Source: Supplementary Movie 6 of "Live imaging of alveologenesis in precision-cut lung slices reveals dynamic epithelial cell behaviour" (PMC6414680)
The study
The authors cut 300 µm slices from agarose-inflated lungs of postnatal C57BL/6 mice, keep them alive in culture, and film them for many hours to see how epithelial cells behave while alveoli form.

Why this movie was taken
It is one of the basic fluorescence recordings of a postnatal day 3 slice, with no inhibitor mentioned. Red is an EpCAM-FITC antibody, which labels epithelial cell membranes; cyan is SiR-DNA, which labels all nuclei. Widefield imaging (×40), deconvolved; the paper says its 2D movies show the best-focused single z-plane. Single panel. One frame every 15 min, clock in h:min:s from 00:00:00 to 14:15:00. Scale bar 50 µm. 'a' marks alveolar airspaces; white dashed lines outline airspaces, including a small one within the interstitium. Green arrows 1, 2 and 3 point to three numbered EpCAM-positive cells in the first frame; the arrows and outlines are in the same place in the last frame.

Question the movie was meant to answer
What, if anything, do the epithelial cells, especially the three numbered ones, do over about 14 h relative to each other and to the outlined airspaces?

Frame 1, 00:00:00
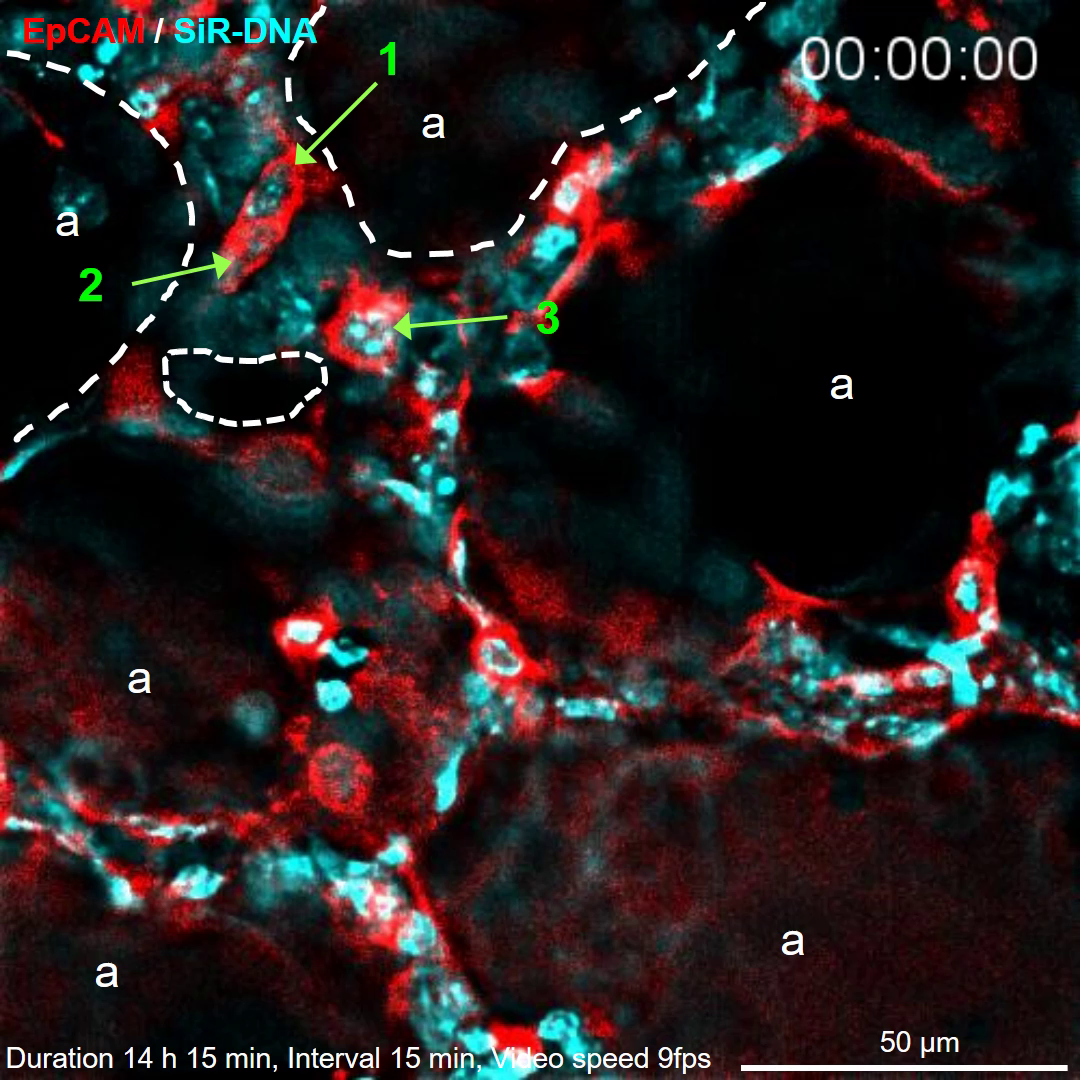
This slice is from a mouse lung at postnatal day 3, about when broad saccules begin to be subdivided into alveoli. Each wall between airspaces is a sandwich, with epithelium on both faces and fibroblasts, capillaries and immune cells in the interstitium. From other work, flat type I cells provide the gas-exchange surface, while cuboidal type II cells make surfactant and act as progenitors. New septa are usually attributed to myofibroblasts, elastin and capillaries; filming asks whether epithelial cells also move and rearrange.

Here the epithelium forms thin EpCAM-positive strips along airspace edges, probably type I cells or their edges, and compact cells with a full EpCAM rim, probably type II, though EpCAM alone cannot prove this. Cells 1 and 2 already adhere end to end as an elongated pair about 20 µm long, in the wall between the two large outlined airspaces. Cell 3, rounded and roughly 12 µm across with a ragged membrane, sits apart, separated from them by a patch of EpCAM-negative nuclei, presumably mesenchymal or endothelial. The small outlined space, about 25 µm wide, lies beside them within the interstitium. In a single plane it could be a separate lumen or a slice through a larger one. No movement can be judged yet; the gap between the pair and cell 3 is the baseline.

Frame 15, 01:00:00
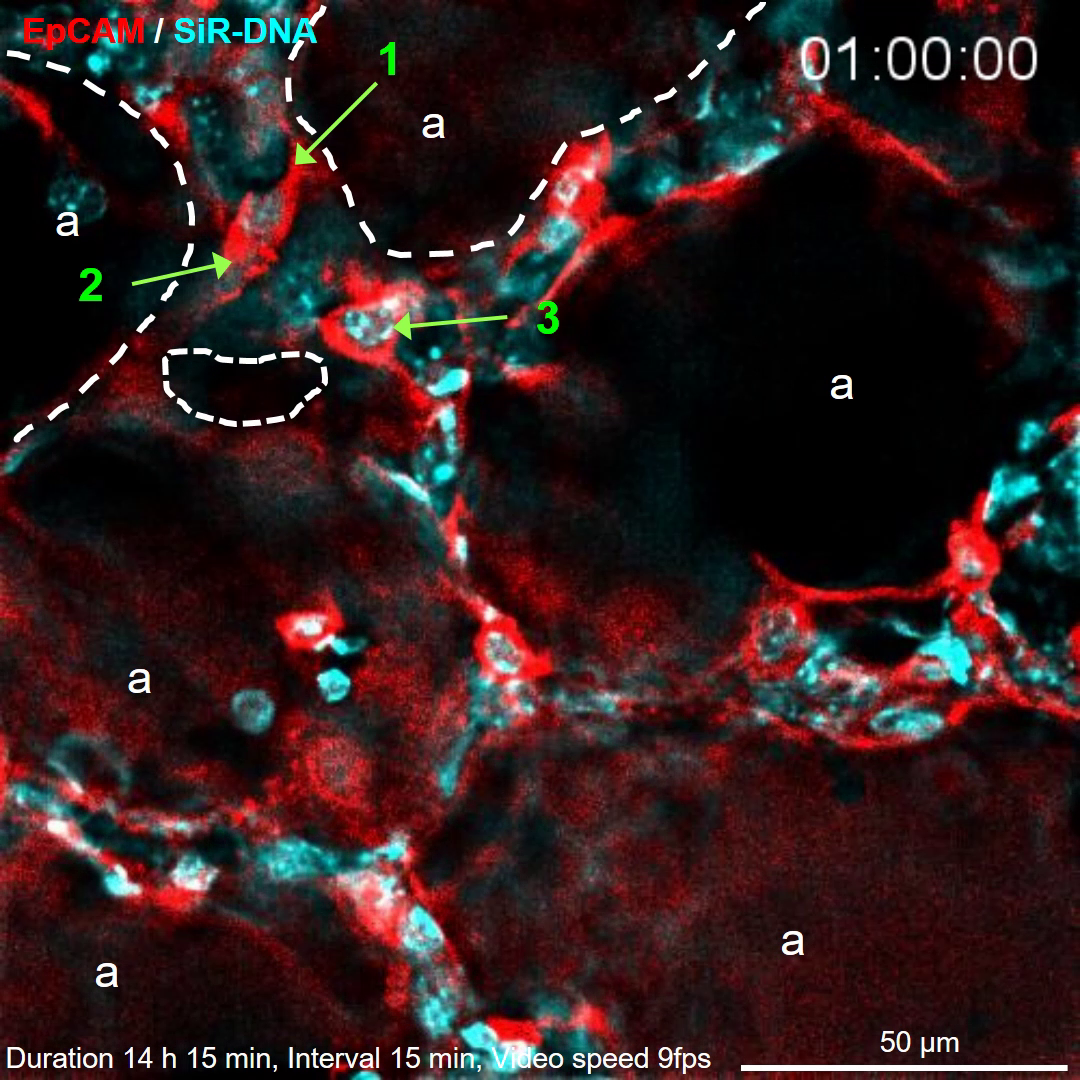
Cell 1 begins to slide along the wall toward cell 2, while cell 3 reshapes without travelling. Cell 1's bright nucleus moves 2 to 3 µm down the pair's long axis, and its upper end thins to a strip still tied to the edge of the neighbouring airspace. Cell 2's weaker nucleus can no longer be told apart, and its end fades into a faint tail; cell 1 may be riding over it, or cell 2 may be leaving the plane.

Cell 3's ragged, rounded outline becomes angular, with one corner pointing toward the pair and an EpCAM-positive extension running down the adjoining wall, while its nucleus stays almost in place. This fits an epithelial cell reorganising cortical actin and adhesions, although tilting in the single plane could contribute. EpCAM-negative nuclei still fill most of the gap, with only a weak EpCAM-positive patch beside cell 3, and the small space remains open.

Around the large neighbouring airspace, EpCAM strips look longer and more continuous. Because other cells sharpen or fade together, a small focal shift explains this better than rapid epithelial spreading.

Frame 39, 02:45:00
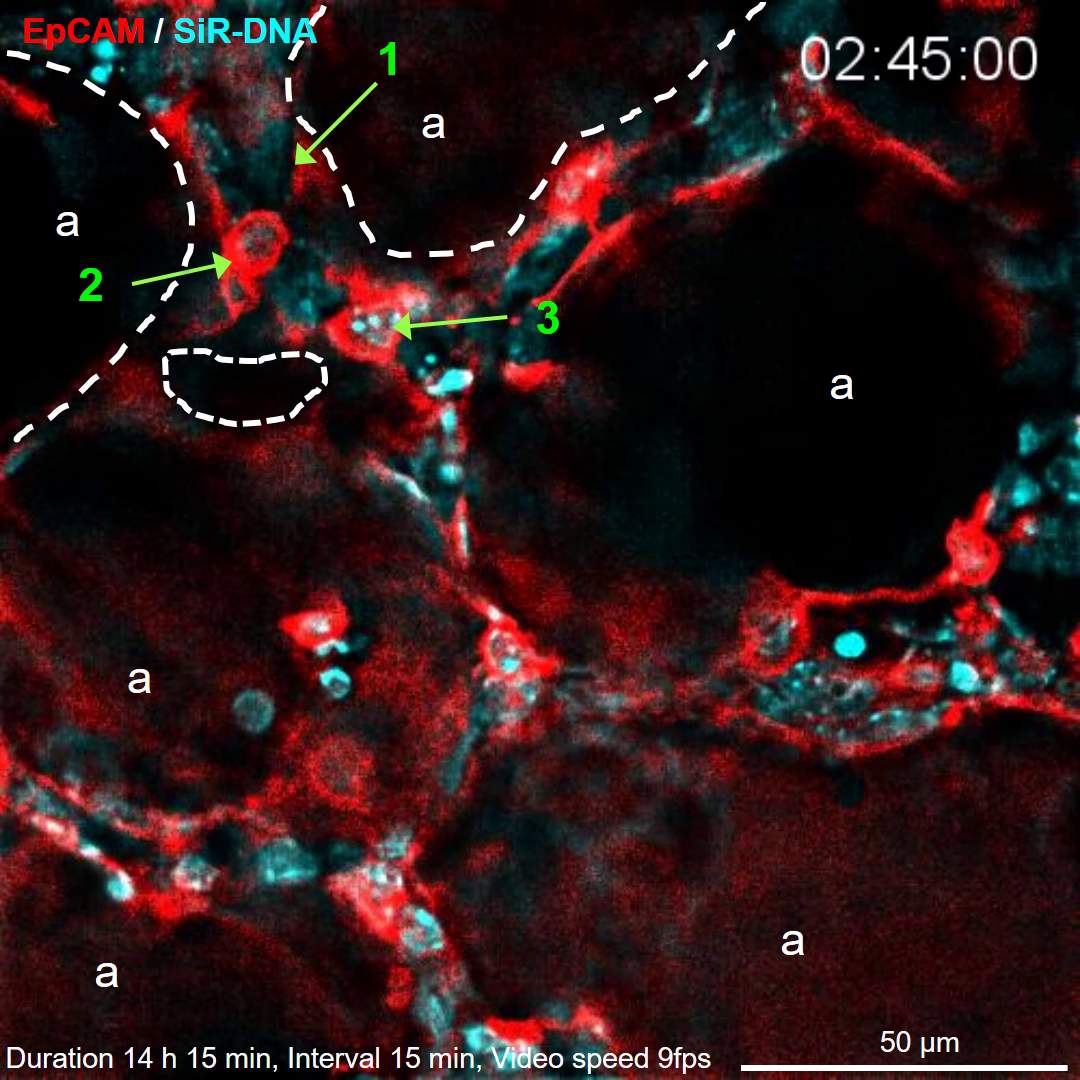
Cell 1 lets go of one airspace edge and rounds up farther along the wall, while cell 3 stays anchored. Its nucleus can be followed continuously: it moves another 4 µm or so, about 6 to 7 µm since the start, until the compact EpCAM-rimmed body sits where cell 2 was marked. By 2:00 a gap separates this body from the airspace edge that held its upper end, leaving only an EpCAM-positive strip behind. Release of adhesion there with actomyosin contraction would probably explain it; the diffuse nucleus argues against mitotic rounding.

Below the body hangs a small EpCAM-positive loop with a faint DNA spot inside around 2:30. It may be cell 2, squeezed or mostly out of plane, or a process of cell 1.

Cell 3's nucleus barely shifts, but a small EpCAM-positive patch brightens in the gap beside its corner from about 1:30. It is not yet clearly continuous with either side, so contact is not established.

In the thick wall bordering the largest airspace, DNA signal within a dark cleft sharpens into a compact, round nucleus between about 1:30 and 2:15. It could be a mobile immune cell or a condensing nucleus.

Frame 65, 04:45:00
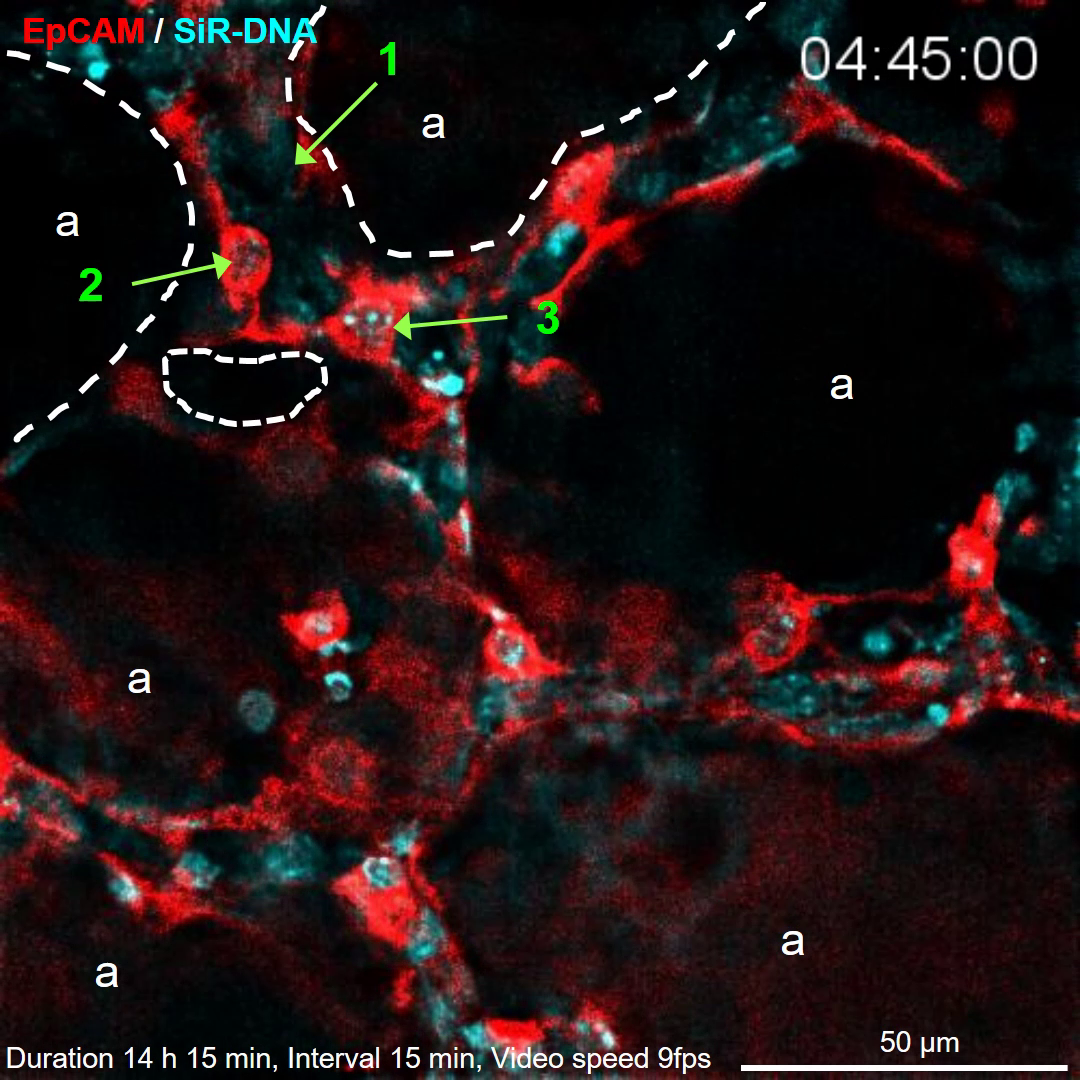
Both sides now build the link between the pair and cell 3. The EpCAM-positive patch beside cell 3 joins its pointed corner by about 3:00 and by 3:15 has lengthened into a process reaching roughly 9 µm beyond it, along the near edge of the small interstitial space. The tail below the rounded body lengthens toward it, and between 3:30 and 3:45 the two meet. By 4:45 the join is a continuous EpCAM-positive bridge. Meanwhile the body's nucleus, still traceable to cell 1, settles another 3 µm or so, leaving it about 22 µm from cell 3's.

Actin-driven protrusion from both partners, followed by adhesion and tension, would probably explain this; EpCAM and cadherins could both support contact, although overlap in one plane cannot prove a junction. The bridge could give the small space an epithelial edge. The tail may belong to cell 2 or be a process of cell 1: no distinct nucleus remains in it, but a flattened cell with its nucleus out of plane is possible.

In the thick wall bordering the largest airspace, the compact nucleus shifts about 5 µm and dims, consistent with a mobile cell or with one leaving focus.

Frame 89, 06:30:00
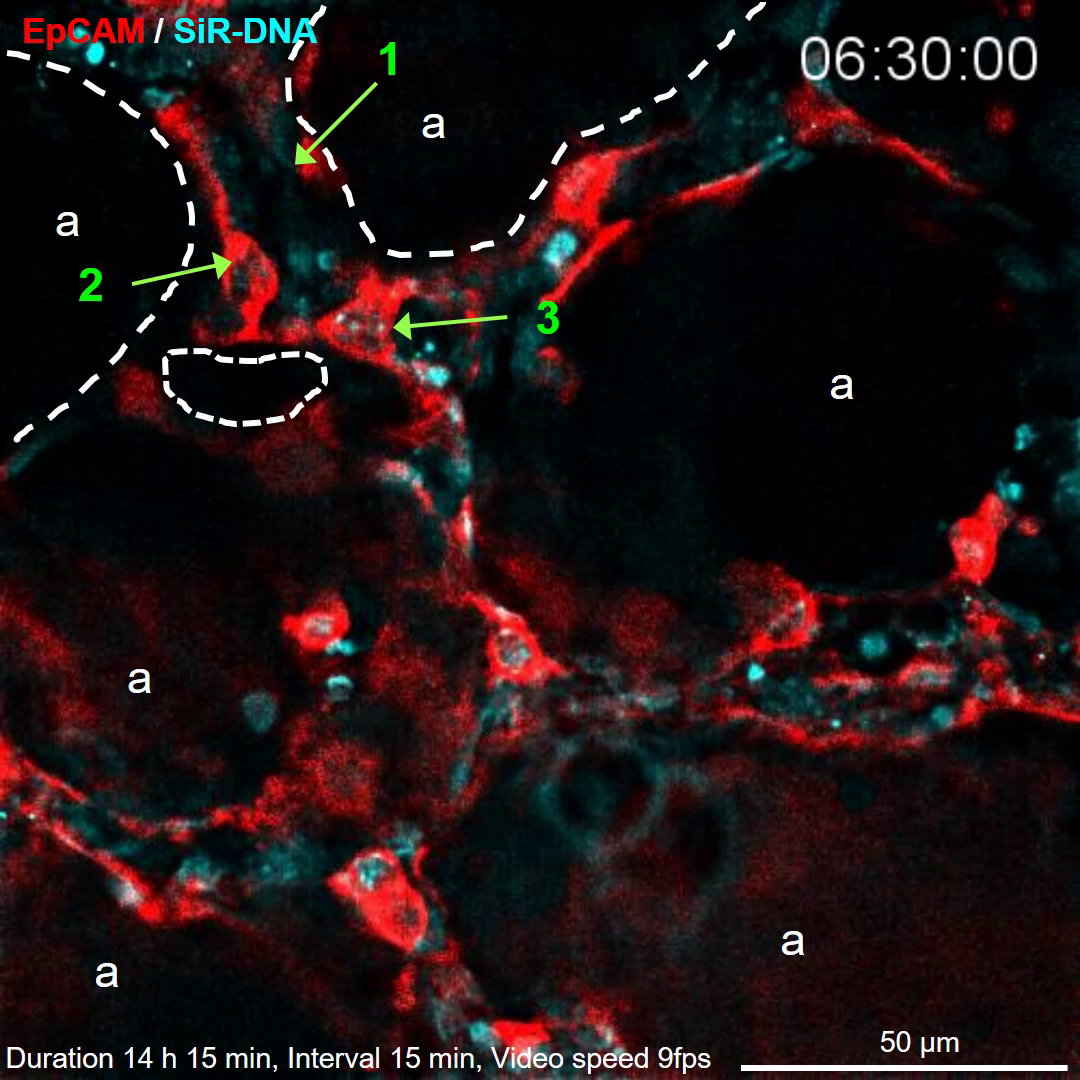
The two bridged cells now draw closer from both ends. The body carrying cell 1's nucleus settles about 2 µm toward the bridge, making its travel since the start roughly 11 µm. Cell 3's nucleus shifts about as far the other way, mostly after 5:00, so their separation falls from about 21 to between 17 and 19 µm. The stalk shortens and thickens as the body becomes teardrop-shaped, and cell 3's facing side tapers into a broad wedge. This looks like tension across the new link: actomyosin contraction probably pulls the cell bodies together, although strain in the surrounding tissue could do the same.

An EpCAM-positive strip now joins the body to the opposite airspace's edge, not to the edge cell 1 left earlier. The bridge still lines the small space, but grainy signal near cell 3 leaves a mature junction unproven. A small EpCAM-positive patch at position 1 lies on the airspace margin, so it is probably lining epithelium.

In the thick wall bordering the largest airspace, a few compact DNA specks appear from about 5:00. They could be nuclear fragments or debris; no mitotic figure supports division.

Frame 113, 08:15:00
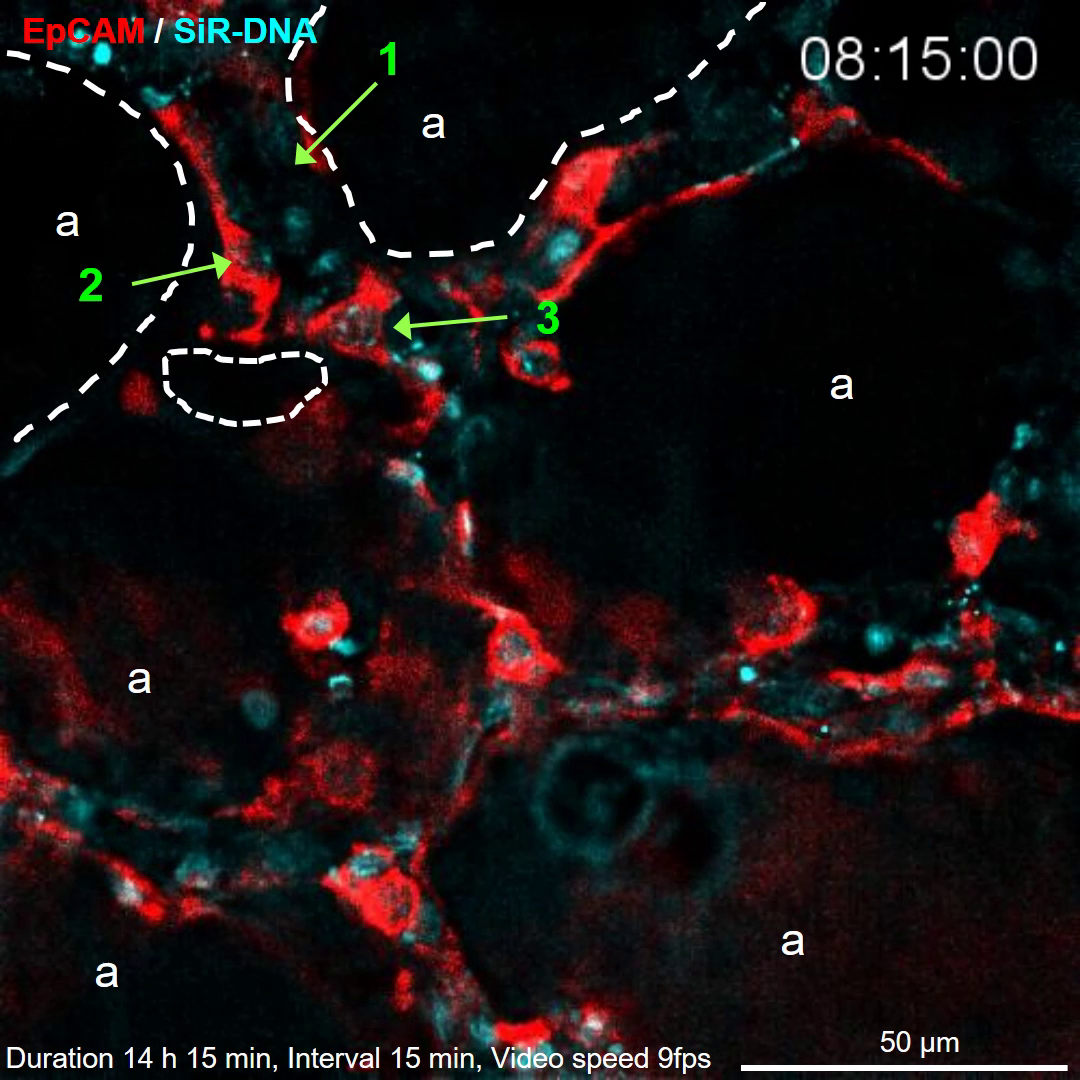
The body beside position 2 stops advancing and hollows into a hook, while its link to cell 3 weakens. From about 6:45 a dark gap opens just beneath the nucleus traced from cell 1. That grainy nucleus shifts back toward the upper bend, where only weak DNA signal remains by 8:15. Below it, EpCAM-rich membrane curves around the hollow and ends in a foot along the small interstitial space. The cells may be opening a small lumen, or a second cell, perhaps cell 2, may be turning edge-on in the plane; a tilted or folded cell could look similar.

Cell 3's nucleus stays almost still and its wedge keeps pointing toward the foot, but from about 8:00 only weak, broken signal joins them. The contact is therefore probably dynamic rather than a stable junction, unless the bridge has dropped below the plane. The patch at position 1 thins along the airspace margin.

Across from cell 3, a rounded epithelial cell on the largest airspace's edge gains a complete EpCAM rim around its nucleus, more likely by entering focus than by forming anew.

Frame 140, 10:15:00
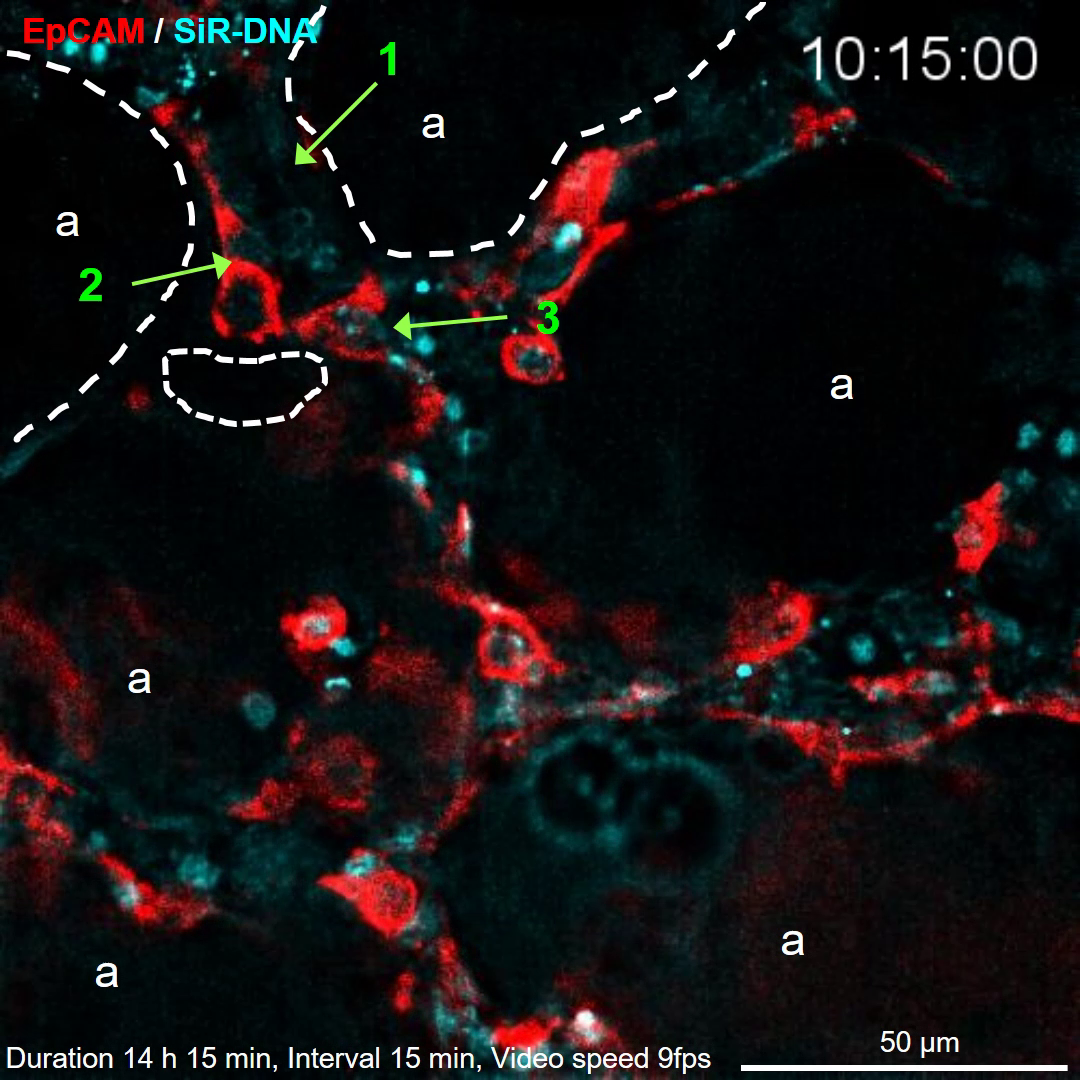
The hook closes into a rounded, EpCAM-rimmed body, and contact with cell 3 is regained. The rim, about 11 by 12 µm, closes mostly between 8:45 and 9:15 as the foot beside the small interstitial space is drawn in, then holds its form with a narrow stalk up the wall. Cortical actomyosin tension probably drives the rounding. Only faint DNA signal lies inside, well below that of cell 3's nucleus, and weak signal persists just above the rim where cell 1's nucleus was last seen. The rim may therefore be membrane around a tiny lumen, or a cell cut mostly outside its nucleus; whether it is cell 1, cell 2 or both is no longer clear. No condensed chromosomes suggest mitosis.

The break to cell 3 is widest around 8:30 to 8:45. Cell 3's nucleus hardly moves, but its wedge lengthens, weak signal rejoins from about 9:00, and its tip meets the rim's lower corner by 10:00. Contact looks renewable, though a junction is unproven.

Several EpCAM-negative nuclei between the pair and cell 3 now show DNA only as thin rings 3 to 4 µm across. Chromatin condensed at the nuclear edge, as in a stressed or dying cell, is possible, but focus or dye loss could contribute.

